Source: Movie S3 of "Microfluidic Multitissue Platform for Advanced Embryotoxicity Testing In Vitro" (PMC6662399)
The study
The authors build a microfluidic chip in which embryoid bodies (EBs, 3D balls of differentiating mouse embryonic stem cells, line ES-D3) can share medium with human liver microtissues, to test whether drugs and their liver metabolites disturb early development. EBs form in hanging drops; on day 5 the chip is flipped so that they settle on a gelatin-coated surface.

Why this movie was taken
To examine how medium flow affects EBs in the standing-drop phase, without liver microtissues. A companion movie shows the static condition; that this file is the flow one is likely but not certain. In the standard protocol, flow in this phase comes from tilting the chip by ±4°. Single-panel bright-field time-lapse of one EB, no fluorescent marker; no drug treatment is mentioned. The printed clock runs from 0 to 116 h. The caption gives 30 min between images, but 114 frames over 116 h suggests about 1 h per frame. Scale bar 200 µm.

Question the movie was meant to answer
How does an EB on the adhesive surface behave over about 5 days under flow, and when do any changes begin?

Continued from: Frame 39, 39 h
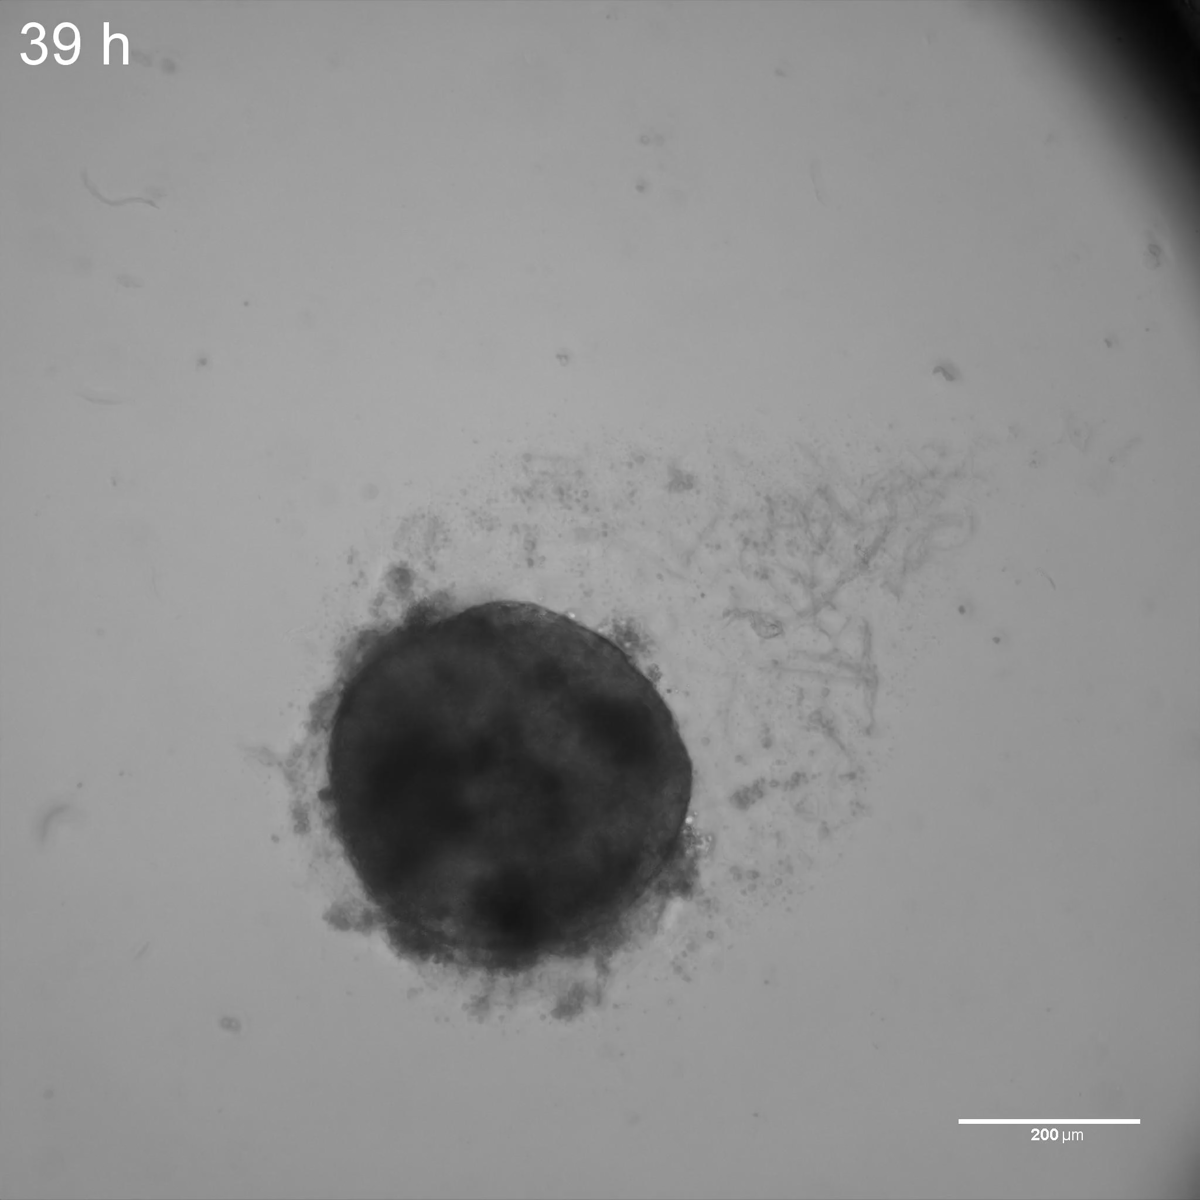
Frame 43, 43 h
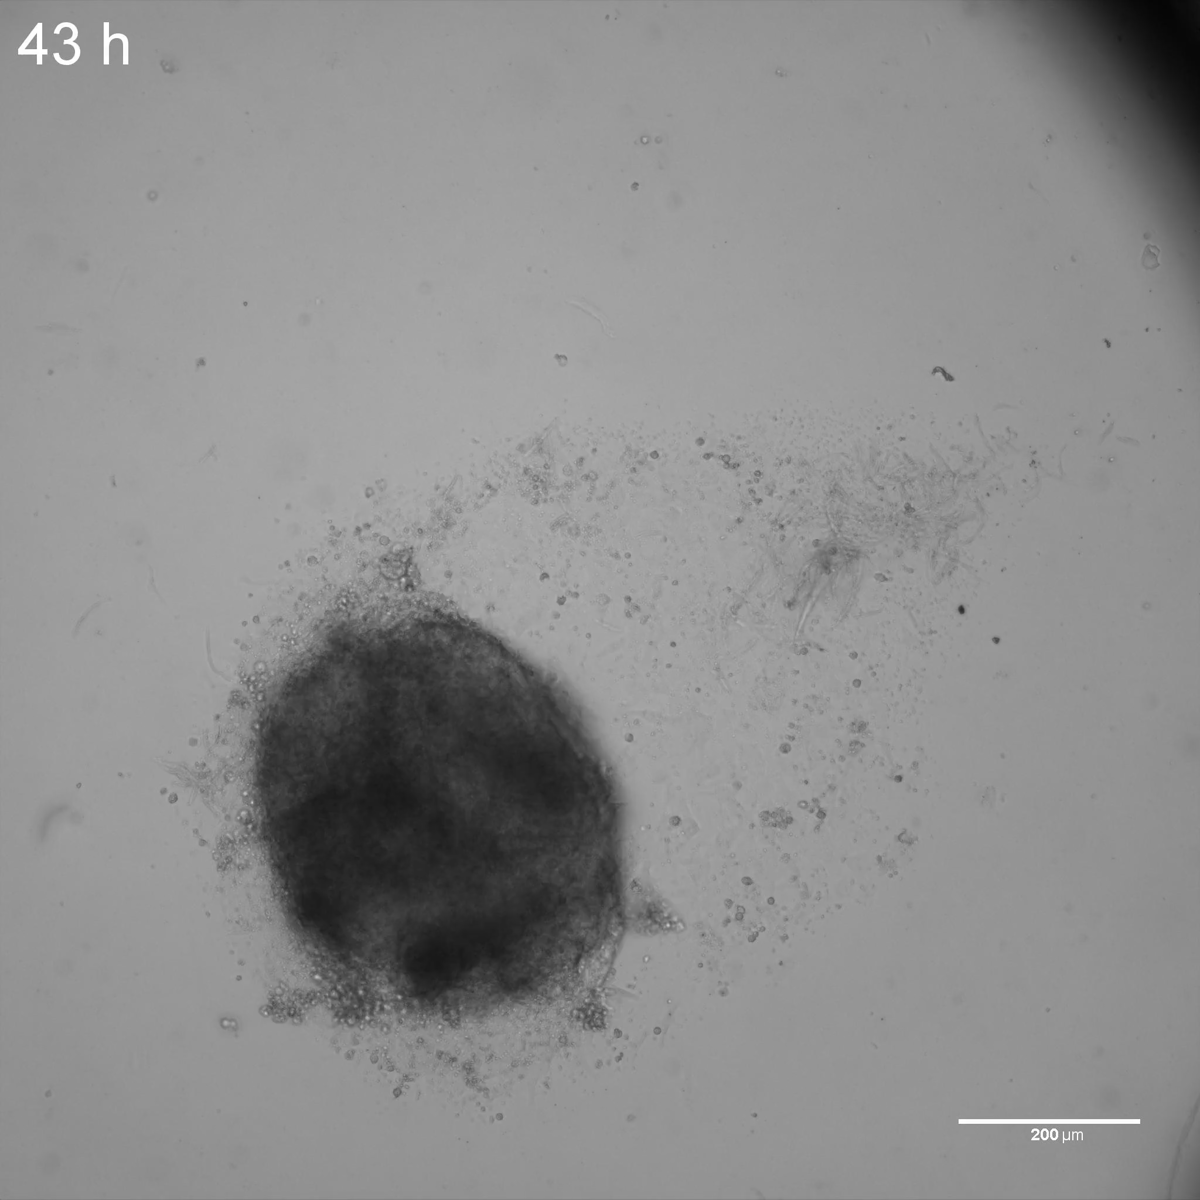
The embryoid body is already spreading as a thin cell layer while its main mass slides on and begins to deform. As the focus drops to the floor at 40 h, faint flat cell outlines appear among the round, probably shed cells, inside the zone that had been gathering particles. This zone has a sharp outer margin about 300 µm beyond the EB on the side it is leaving, and EB plus zone grow from about 0.52 to 0.61 mm² in three hours. The sheet must therefore have started before the floor came into focus.

The main mass travels about 80–95 µm in four hours at a fairly steady pace, with its dense masses keeping their arrangement, so it still translates rather than rolls. From 40 h it changes from a disc to a lopsided oval, about 460 µm along its longer axis. Its trailing side straightens between two small cell clumps that stay almost fixed to the floor, one of which is stretched into a wedge and nearly left behind by 43 h. Local attachments there are probably resisting the moving mass, while a clump near the opposite rim travels with it.

This speed is compatible with cell crawling, and attached cells are now visible, so traction is the likelier driver; biased flow remains possible.

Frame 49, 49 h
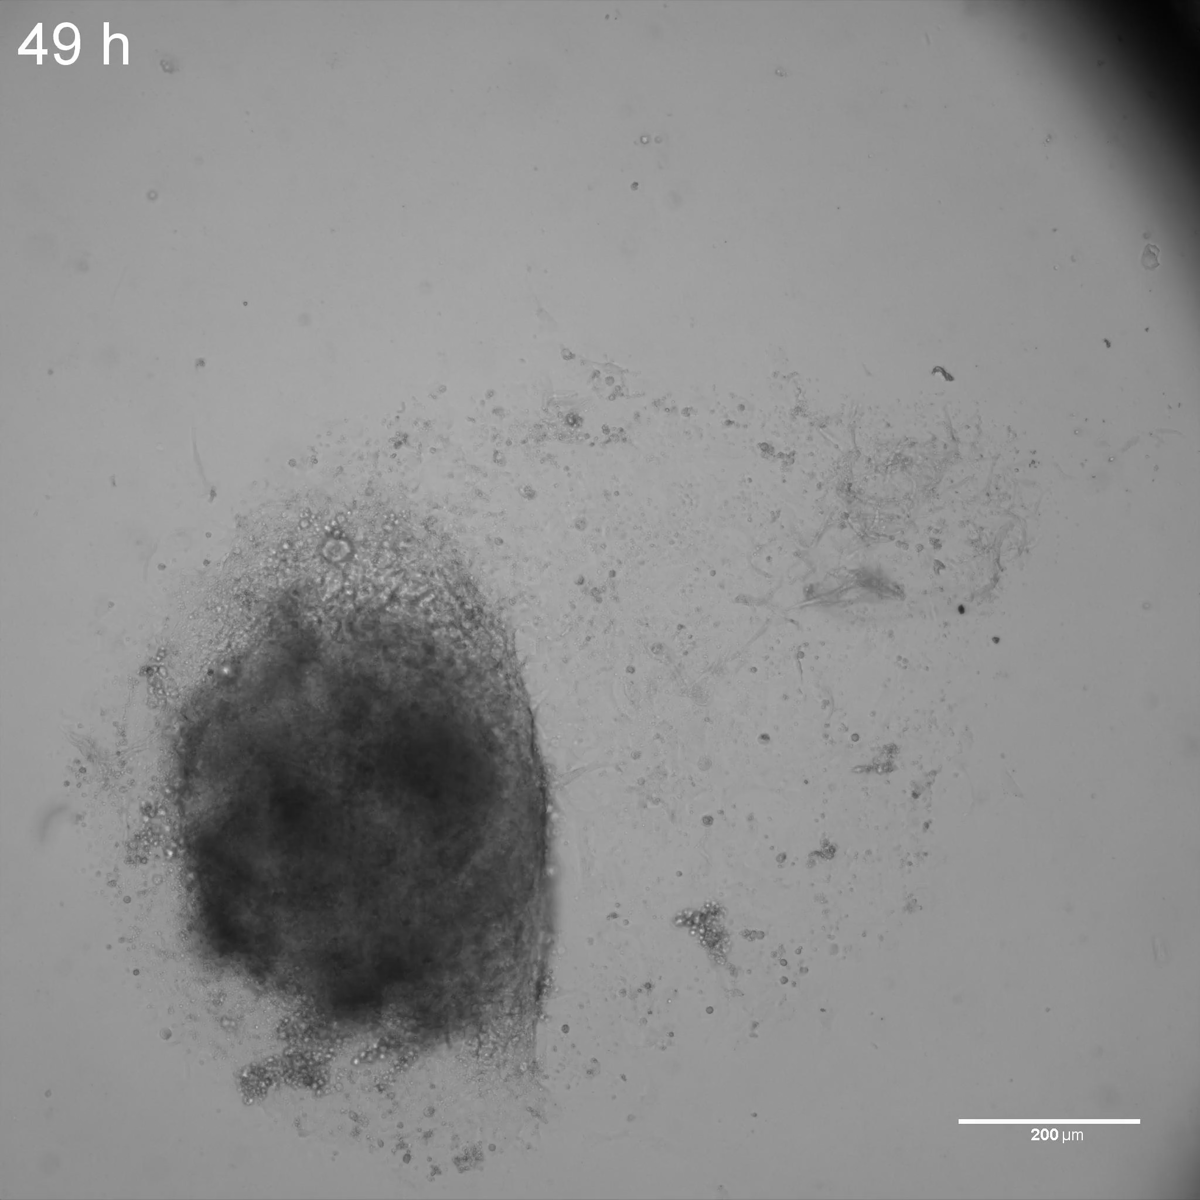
The embryoid body now thickens its outgrowth: besides the thin sheet already on the floor, densely packed cells spill from the main mass. From about 44–45 h a paler zone with individually visible cells widens at the end where a clump was anchored, reaching about 100 µm by 49 h, while a smaller one fans out opposite. Peripheral cells are probably gripping the gelatin through integrins and crawling outward, though some could be left exposed as the mass moves on. The core lightens and its dense masses blur, consistent with thinning. The thin sheet also keeps expanding, so EB and sheet together cover about 0.8 mm².

The trailing side straightens into a taut edge between the two spreading zones, as expected if actomyosin tension pulls on anchored ends; fine threads behind it may be retraction fibres.

The main mass still advances, more slowly, about 85–100 µm in six hours. The stretched wedge of cells is held above the floor until 47 h. An hour later it lies about 60 µm farther from the body, sharply focused on the floor, while nearby clusters shift much less. A tether to the body probably gave way and let the wedge recoil and drop; moving medium could have helped.

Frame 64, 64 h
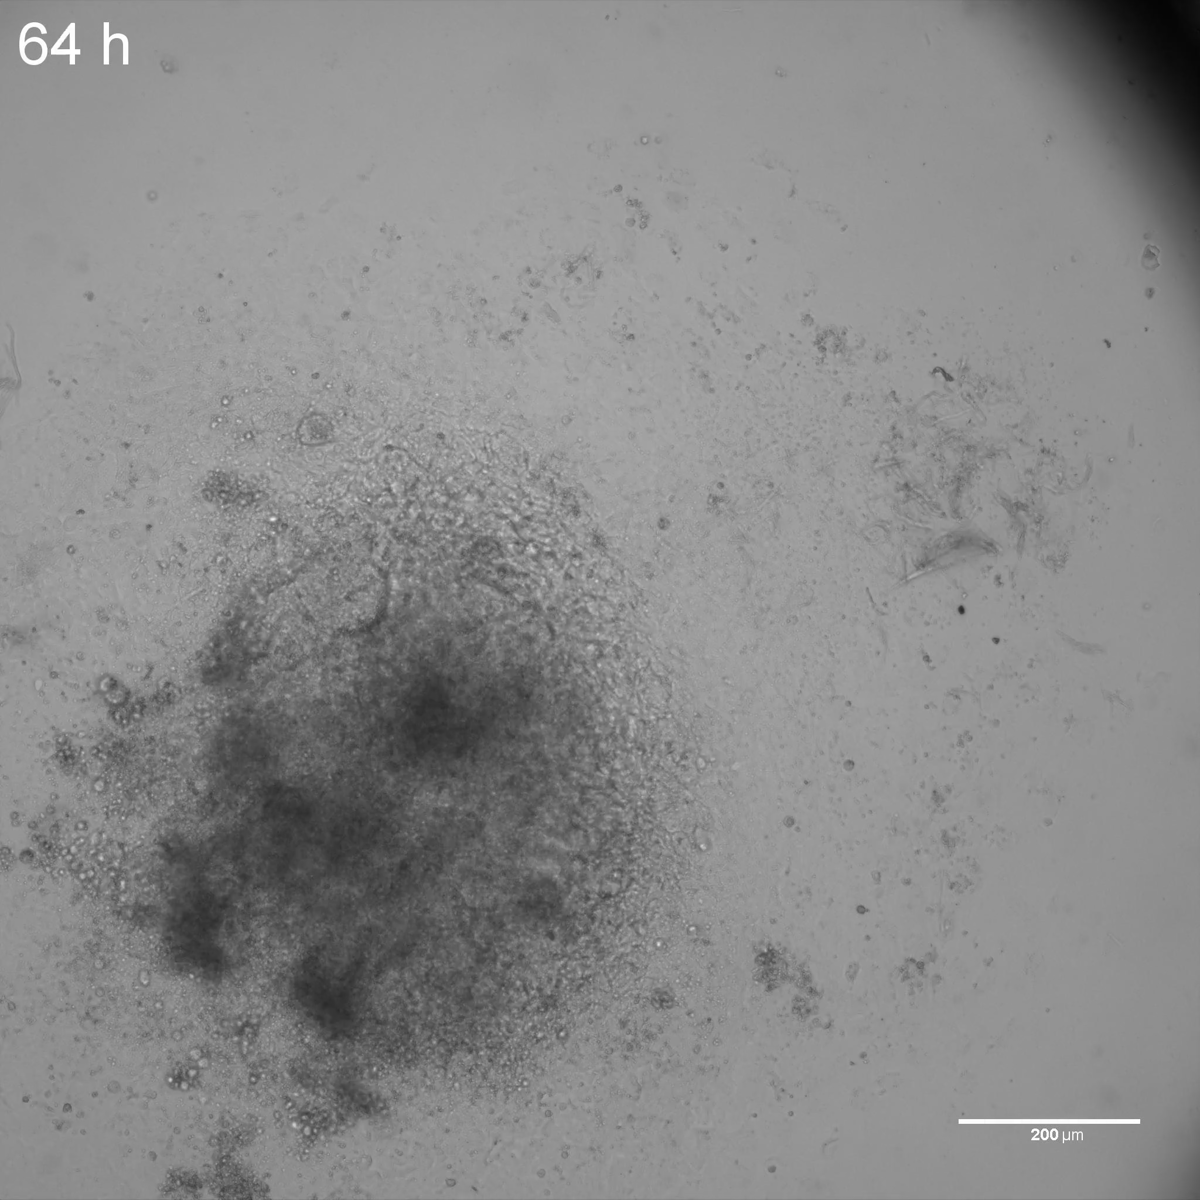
The embryoid body now spreads as an attached mound. Its one-way travel largely stops, and its dense lumps draw slightly apart instead of moving together. The core pales and breaks into separate dark islands as the tissue flattens, while packed, individually visible cells cover a growing area.

The taut trailing edge persists to about 54 h, frays into a faint thread by 57 h, then gives way to cells advancing about 140 µm in ten hours. Stronger grip along that side has probably outweighed the actomyosin tension thought to hold it straight.

The thin sheet keeps spreading ahead of the packed cells. Debris lying on it shifts outward in several directions, at up to about 10 µm per hour, while floor marks stay put. Migrating cells are probably carrying it, since flow would tend to push it one way. EB and sheet together now cover more than 1.2 mm² and run out of view on some sides.

Round clumps gather along the ragged opposite side, probably shed or dying cells.

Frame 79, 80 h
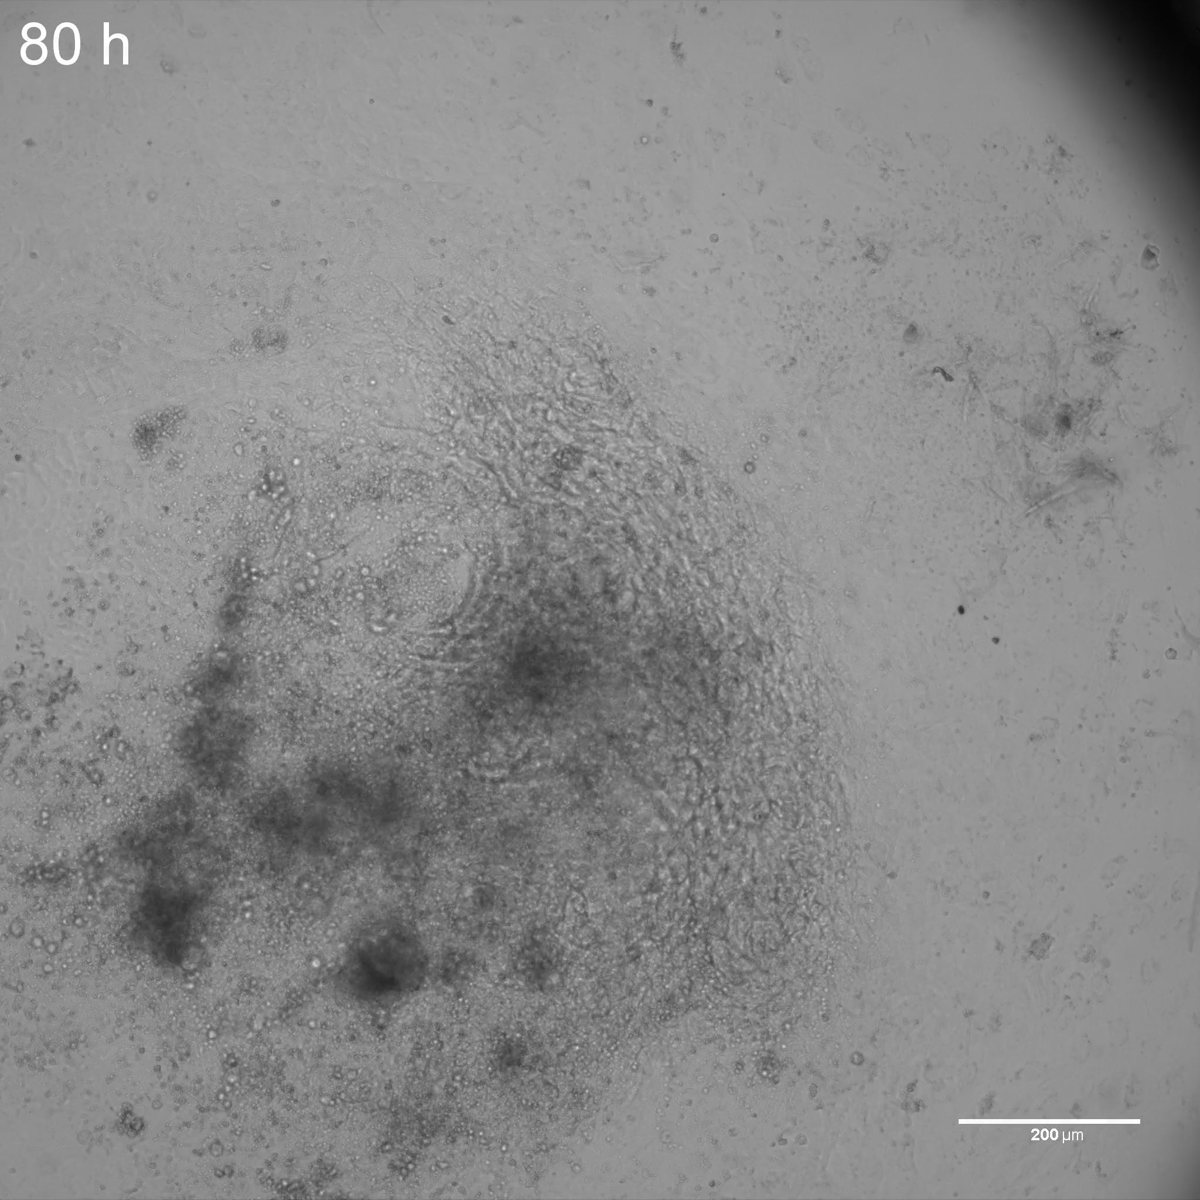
The attached embryoid body is turning from a mound into a broad, layered outgrowth, with its tissue stretching apart as it spreads. Densely packed cells advance about 160–175 µm in 16 h along the formerly taut side, a steady 10 µm/h, probably through integrin-based crawling plus proliferation. The central dense mass follows for about 120–140 µm, while the darkest one on the ragged side moves only about 40 µm the other way, so their separation grows from roughly 360 to 500 µm. Another mass on that side rounds into a compact knot, as expected where cohesion still wins locally.

Between them, a small curved fold becomes a closed loop by about 69 h, then opens into a wide pale area bordered by curved, aligned cells. This could be an opened cyst or a gap torn in the upper layers by traction; round, probably shed or dying cells lie across it.

Debris keeps moving outward on opposite sides past fixed floor marks, at several µm per hour, so the thin sheet ahead of the dense front is still migrating; flow would not carry it both ways.

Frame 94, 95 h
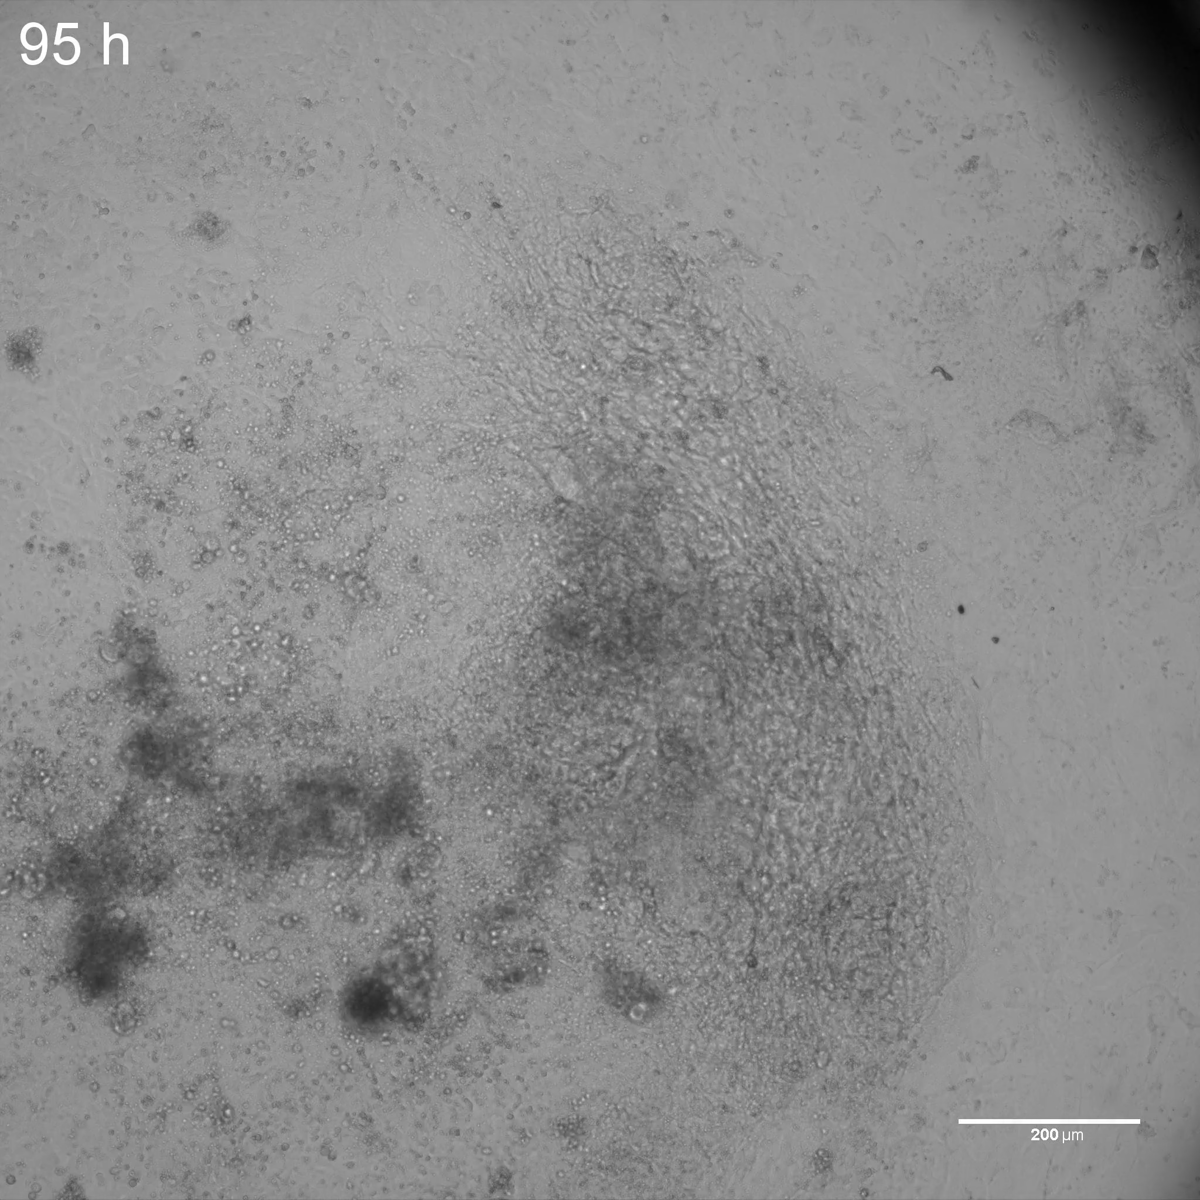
The outgrowth keeps spreading under traction, and the original embryoid body is now coming apart into separate islands on a thin cell layer. The packed front advances about 120 µm in 15 h, near 8 µm/h and so slightly slower than before; adhesion and crawling, probably helped by proliferation, continue. The central dense mass follows by roughly 90–110 µm, broadening and paling as it thins. Masses on the ragged side now move about 75–90 µm the other way, widening the separation from about 500 to 670 µm.

The curved border of the pale area fades by about 85–88 h and the area merges into a broad gap strewn with round cells, favouring torn or thinned upper layers over a lasting cyst. The strand beside it also breaks up.

The compact knot changes from about 82–85 h, gaining a paler, bubbly lobe beside its dark core. This could be small cavities, or loosened and dying cells.

Debris travels up to 160 µm outward past fixed marks, still consistent with a thin migrating sheet.

